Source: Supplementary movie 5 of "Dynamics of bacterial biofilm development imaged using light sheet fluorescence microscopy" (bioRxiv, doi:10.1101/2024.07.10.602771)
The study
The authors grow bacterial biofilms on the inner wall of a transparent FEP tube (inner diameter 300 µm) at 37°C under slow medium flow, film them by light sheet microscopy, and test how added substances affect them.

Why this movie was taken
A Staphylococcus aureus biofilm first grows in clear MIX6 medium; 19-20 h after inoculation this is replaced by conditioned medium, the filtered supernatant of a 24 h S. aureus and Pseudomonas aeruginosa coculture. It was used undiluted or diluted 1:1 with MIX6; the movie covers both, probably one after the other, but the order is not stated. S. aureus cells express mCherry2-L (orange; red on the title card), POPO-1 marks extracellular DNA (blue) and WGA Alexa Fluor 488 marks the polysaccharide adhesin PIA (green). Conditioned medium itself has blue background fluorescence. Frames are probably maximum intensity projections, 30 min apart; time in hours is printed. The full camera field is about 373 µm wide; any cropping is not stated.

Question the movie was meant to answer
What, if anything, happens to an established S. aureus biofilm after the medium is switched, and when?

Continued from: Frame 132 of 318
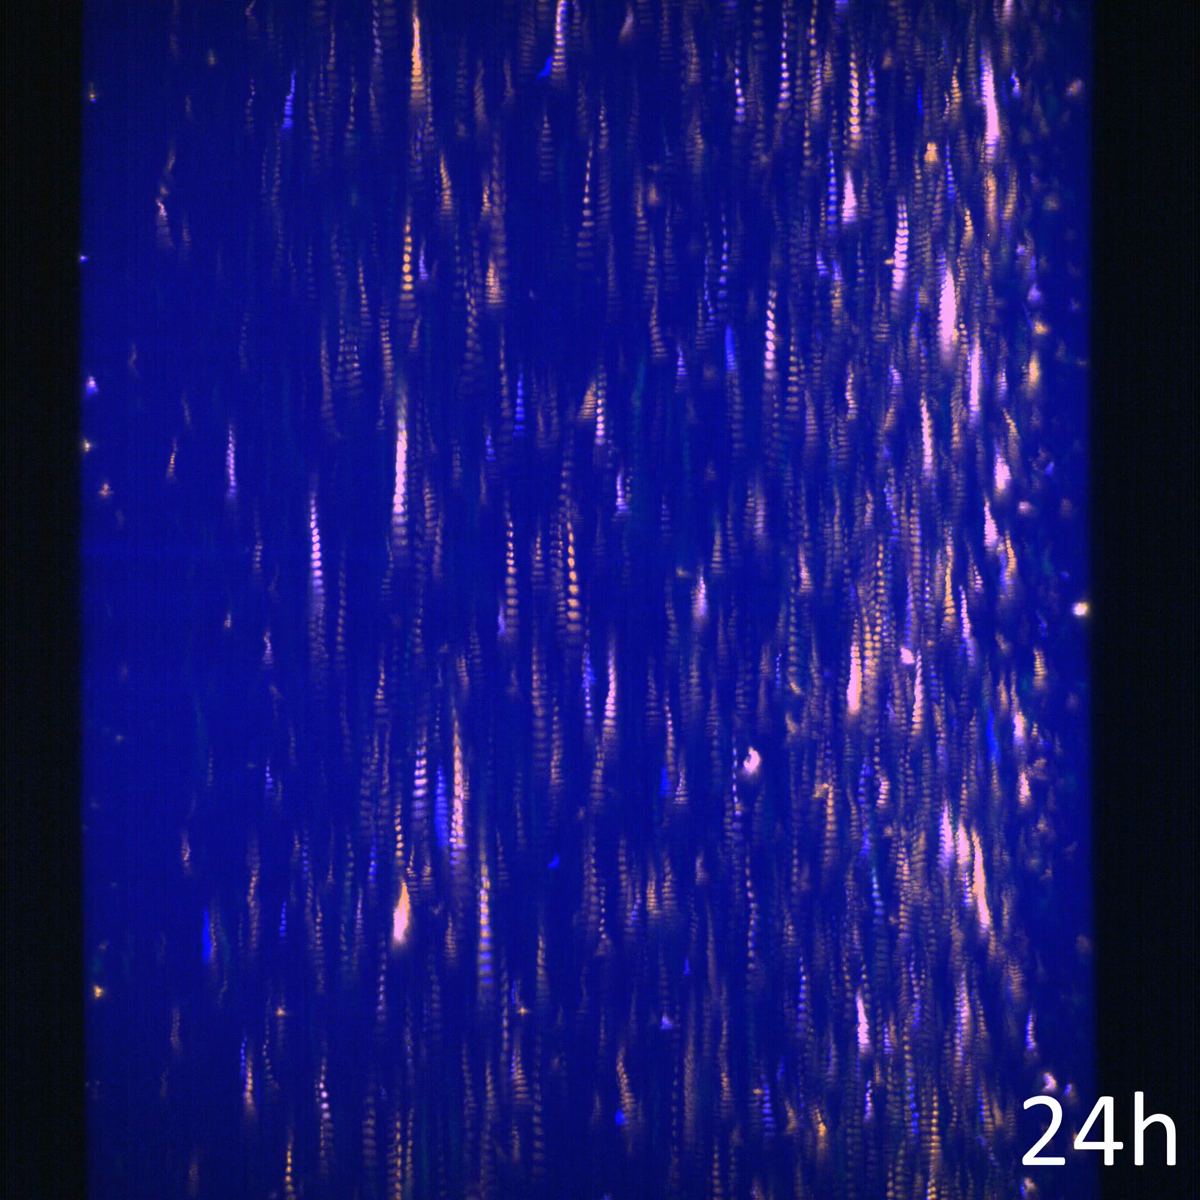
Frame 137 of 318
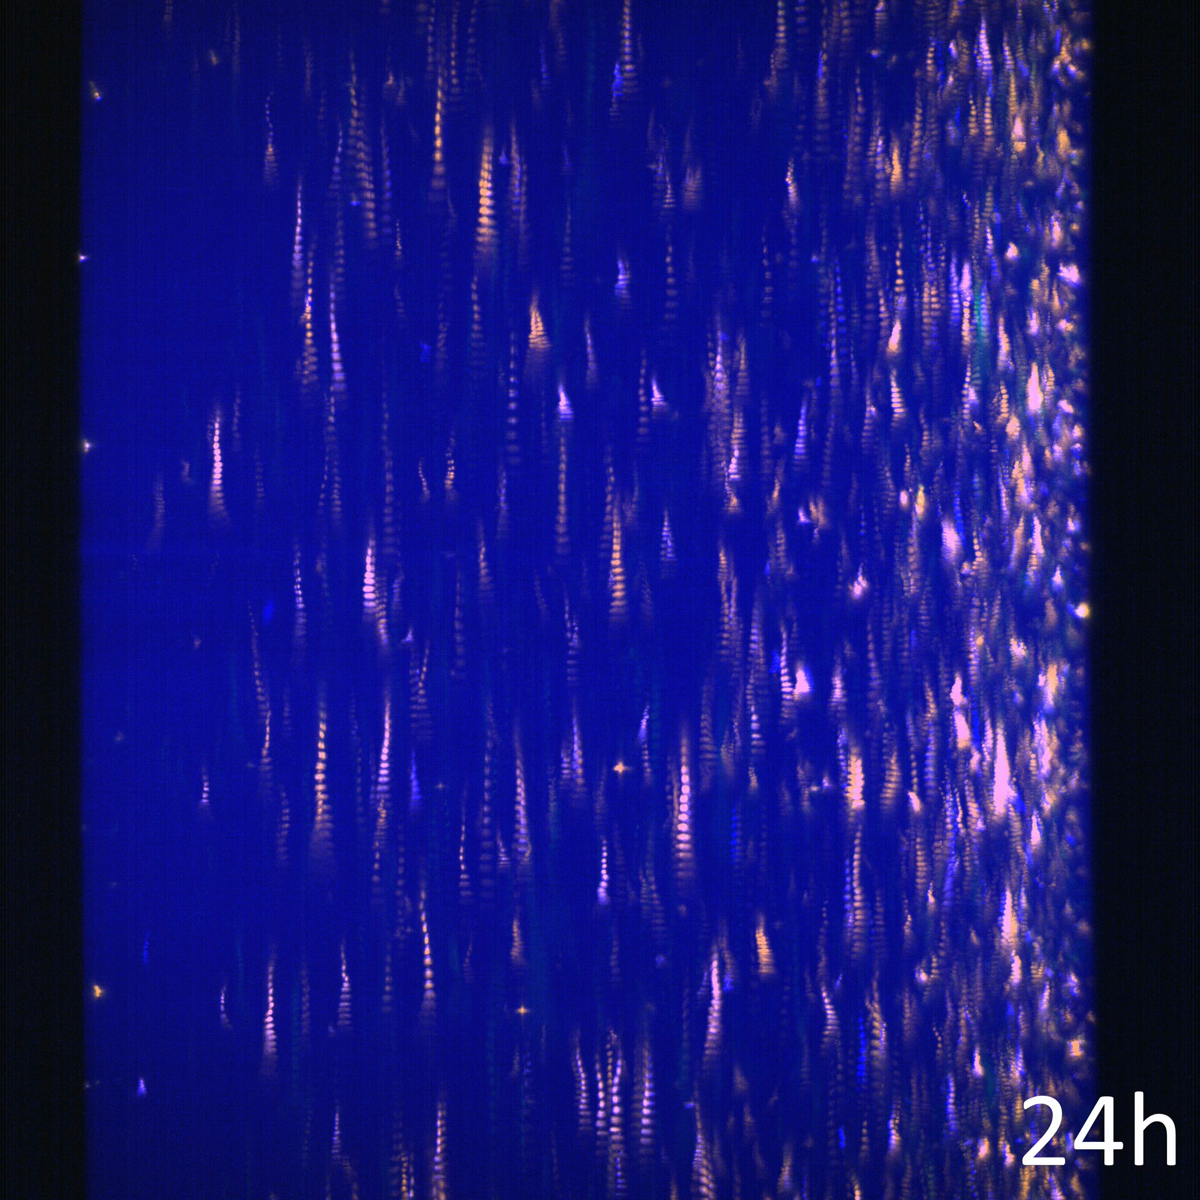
The detached Staphylococcus aureus does not regain the wall as colonies; fragments keep passing through and now crowd the right side of the lumen. The movie repeats the same two 24 h views here, so this is probably a single 30 min step, not an oscillation. Trails thin out in the left and middle, while short, compact mCherry-bearing pieces pack beside the right wall. They may be slowing in the weak flow near the wall, settling there if gravity acts that way, or arriving from a detaching upstream mass. No continuous WGA-rich patch joins them, so this is probably not a rebuilt biofilm.

A few tiny specks on both walls hold their places, showing that some cells or small groups still adhere. Persistent traffic half an hour after the collapse suggests continuing upstream release, making one brief surge or bubble a less complete explanation. Many fragments retain mCherry, so wholesale lysis remains unsupported, although mCherry does not prove viability.

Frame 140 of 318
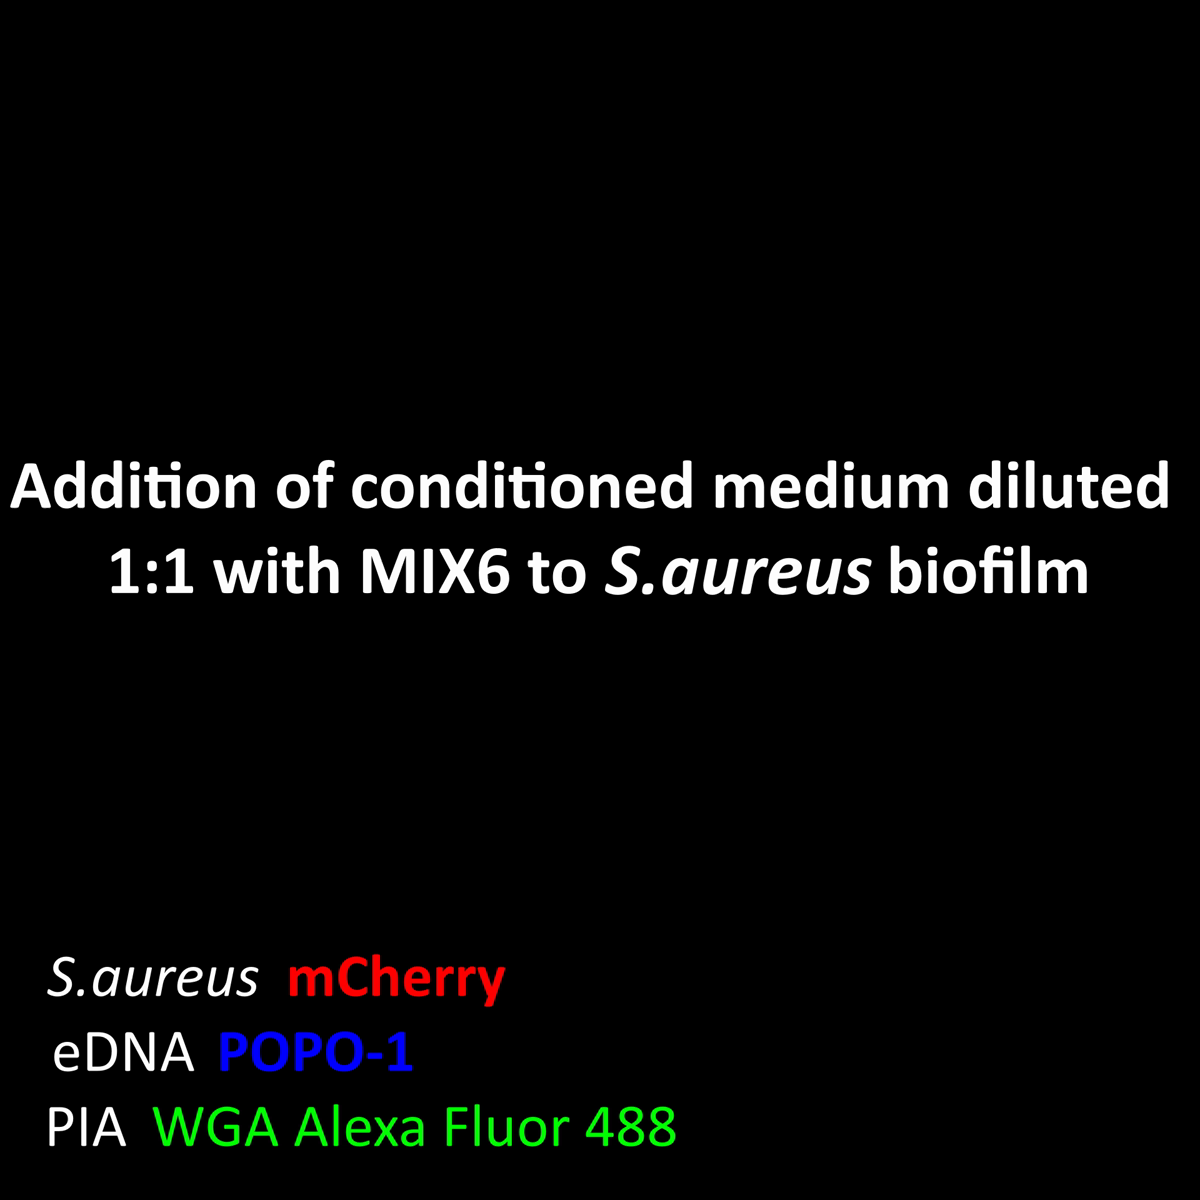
The first Staphylococcus aureus biofilm is last seen detached at 24 h, so whether its few remaining cells would have regrown stays unknown. The movie now turns to the 1:1 dilution, presumably in a separate biofilm, which implies that the collapse just seen was in undiluted conditioned medium. No new cells are visible yet.

Dilution halves any LasA, other proteases, nuclease, surfactants or respiratory inhibitors, while the added MIX6 restores some nutrients. If secreted factors loosen the attachments, detachment should probably come later than the 7 h delay seen before, or be partial, unless even half the dose is saturating. If the biofilm persists, lower dose and better feeding could both explain it. Collapse after a similar delay would make an accidental flow surge less likely, though without proving which component acts. The recurring rearrangements and POPO-1 rise in the first biofilm are the baseline to check for here.

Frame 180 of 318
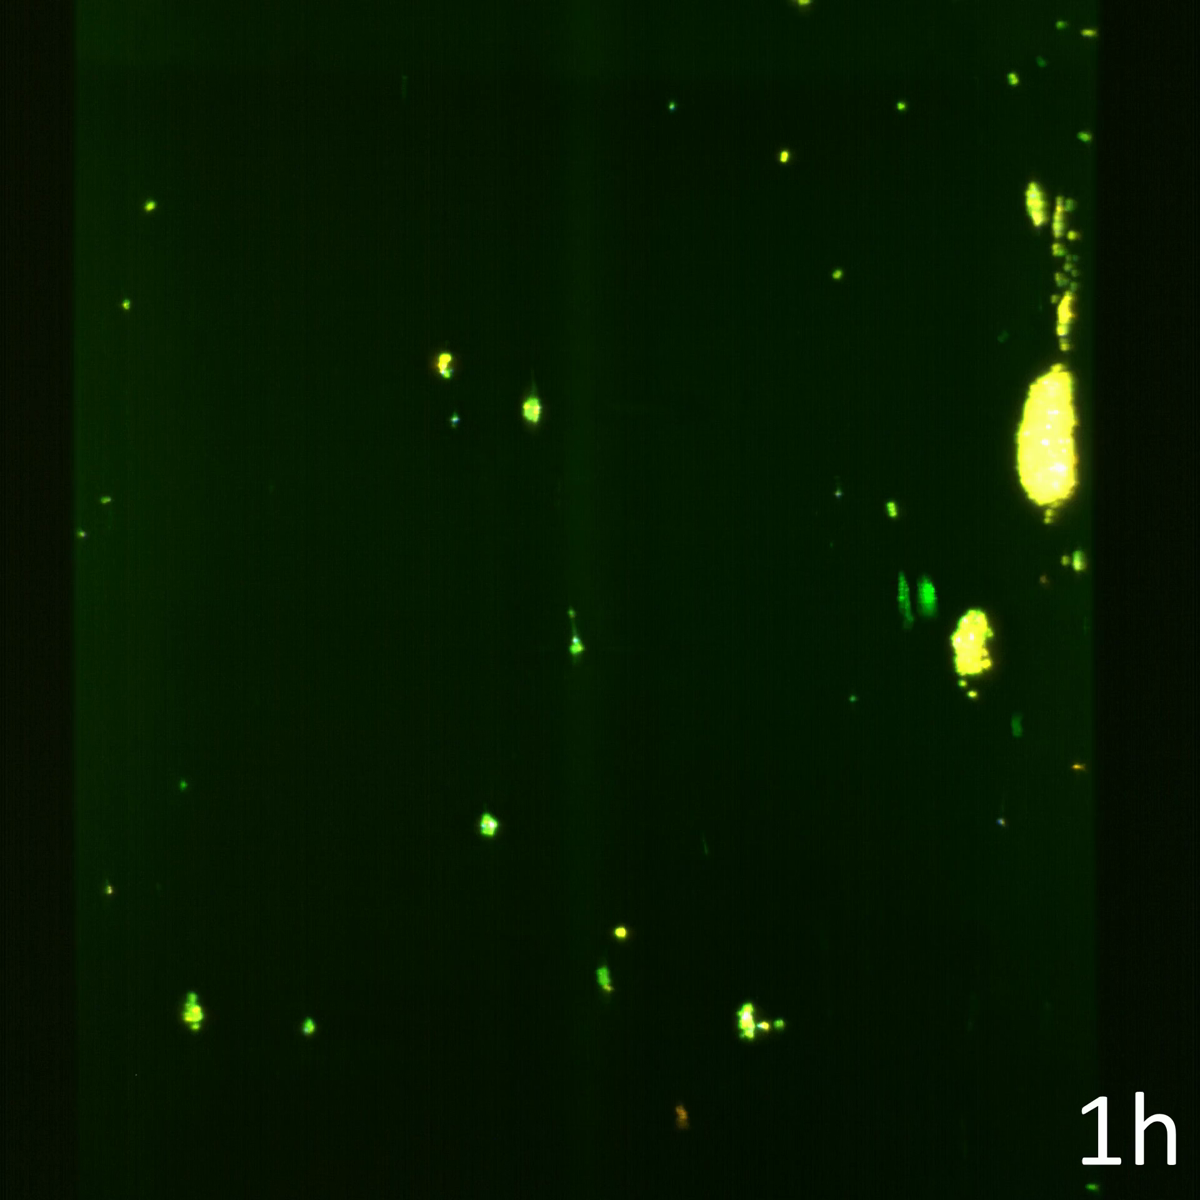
A second Staphylococcus aureus biofilm starts from a fresh inoculum: the clock is back at 1 h and colonisers are sparse, confirming that the dilution was tested separately. Most are single cells, pairs or small clumps on nearly bare wall, but two large aggregates sit near the right side. The bigger one, roughly 20 by 40 µm if the field is uncropped, probably holds over a thousand cells, far more than one founder could produce in an hour, so it almost certainly landed preformed. The small groups strung along the axis beside it may be pieces it shed or cells that lodged separately.

The aggregates are strong in both mCherry and WGA, consistent with carried-over PIA holding them together. A few WGA-rich, mCherry-poor patches could be loose matrix, cell-wall debris, weakly expressing cells or clumps moving between exposures. POPO-1 marks only scattered spots, so little DNA is accessible. Uneven seeding could alter later colony size and anchorage, complicating comparison with the undiluted run.

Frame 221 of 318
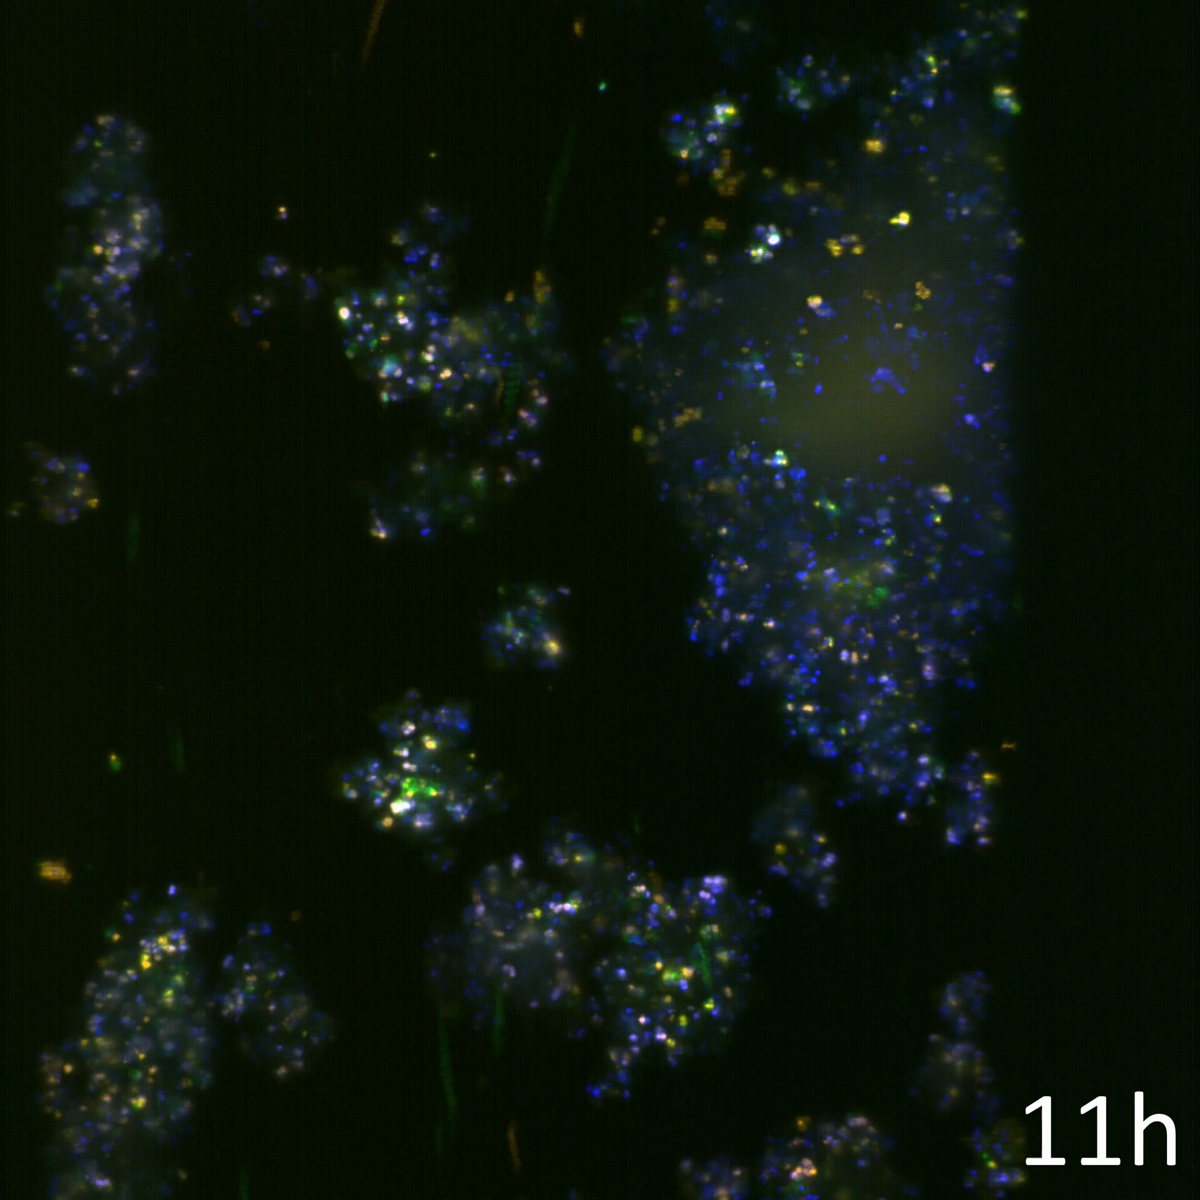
The second Staphylococcus aureus biofilm grows and exposes DNA at the same time. Founders multiply in place, and by 6 h the two large aggregates have fused into one colony, by 11 h about 120 µm wide if the field is uncropped. Expansion slows after about 8 h, perhaps from nutrient or oxygen limitation. Colonies hold their positions, without the first biofilm's sliding.

POPO-1 appears in the big aggregates by 4 h and in most colonies by 6 h, against about 13 h before, so my earlier baseline timing does not carry over. Because the densest groups lead, crowding stress or older dead cells carried in the inoculum may contribute, though staining or display could differ between runs. Its cell-sized dots, some fixed from 9 to 11 h, suggest permeable, non-dividing cells rather than a continuous eDNA network.

mCherry and WGA fade as colonies enlarge, and POPO-1 follows after about 8 h. Label dilution, poor mCherry maturation in low oxygen, bleaching or rescaling could contribute; WGA haze in the lumen also drops by nearly half between 3 and 5 h, so a change in free dye, illumination or display is likely part of it. New mCherry-bright clusters on the big colony by 11 h are probably recent arrivals or actively growing cells.

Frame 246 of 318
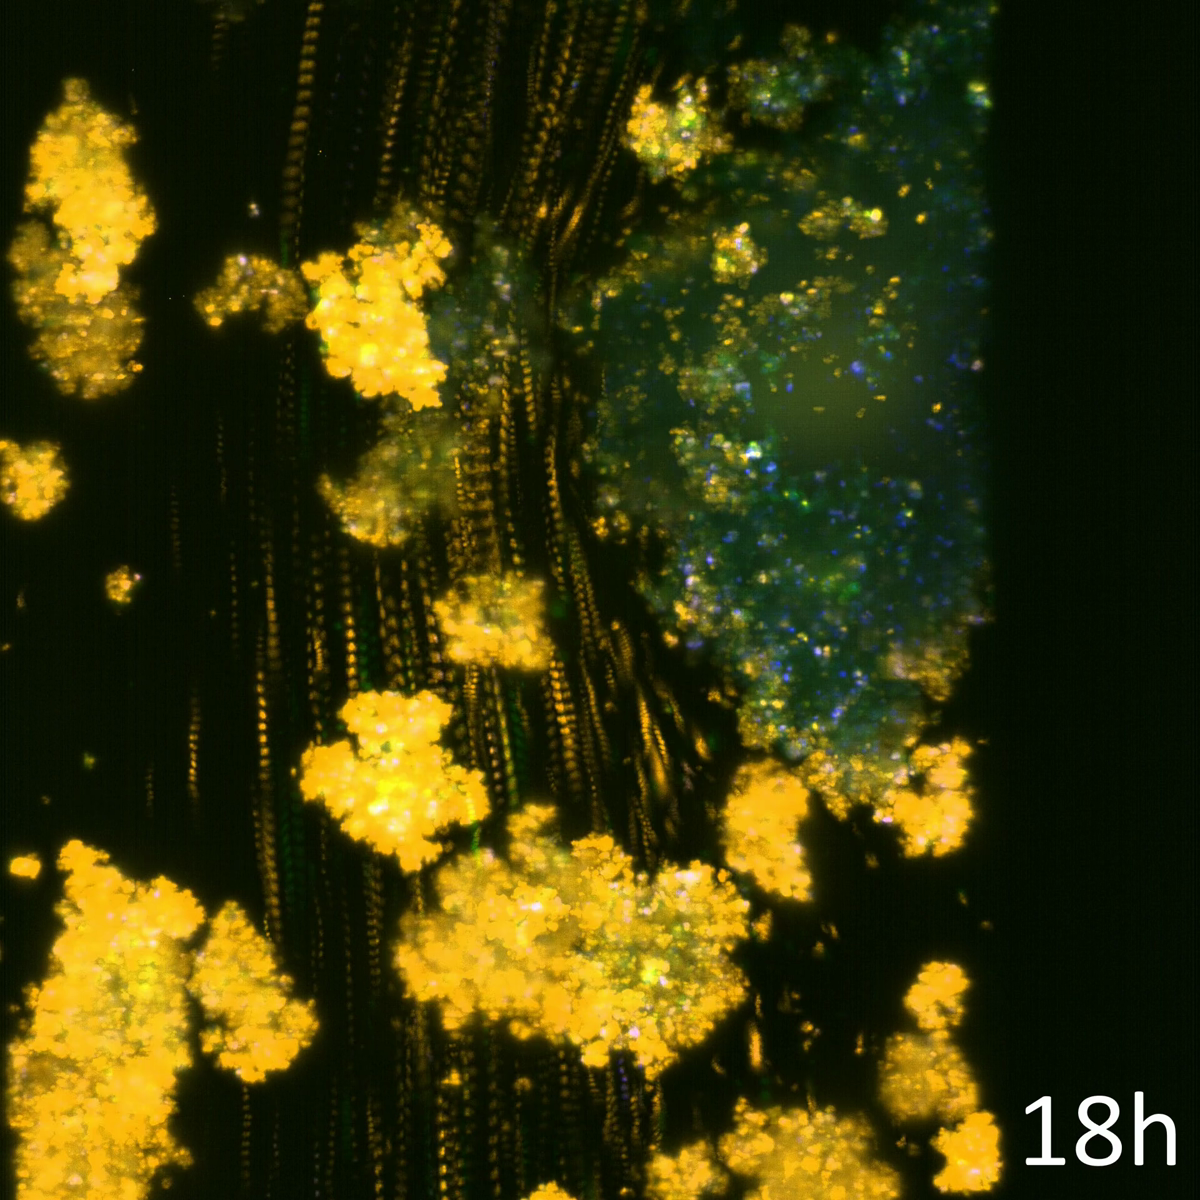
The second Staphylococcus aureus biofilm switches from dim to strongly mCherry-positive while its colonies widen only modestly and mostly keep their places. The rise begins near 12 h, is clearest at colony rims by 13-14 h, then fills most smaller colonies by 17-18 h. Better nutrient and oxygen access may let rim cells make and mature mCherry first, with slower division then letting it accumulate. Rescaling alone cannot explain the gain, because the huge colony stays mostly dim. Its interior is probably starved, oxygen-poor or partly dead, with bright grains and clusters mainly on its surface and lower tip. POPO-1 dots persist there but are overwhelmed elsewhere, so their apparent loss need not mean less DNA.

mCherry-bearing trails multiply and bend around the large colony, which apparently diverts flow through a narrowed lumen. At 17 h, in one 30 min step, most colonies jerk the same way along the axis by about 1-5 µm. The first biofilm was also rearranged at 11 and 17 h, so a scheduled disturbance of the flow may underlie both. No filtrate background is visible yet, so heavy traffic is not filtrate-specific; this weakens my reading of the 23 h trails in the first run as early filtrate-driven shedding.

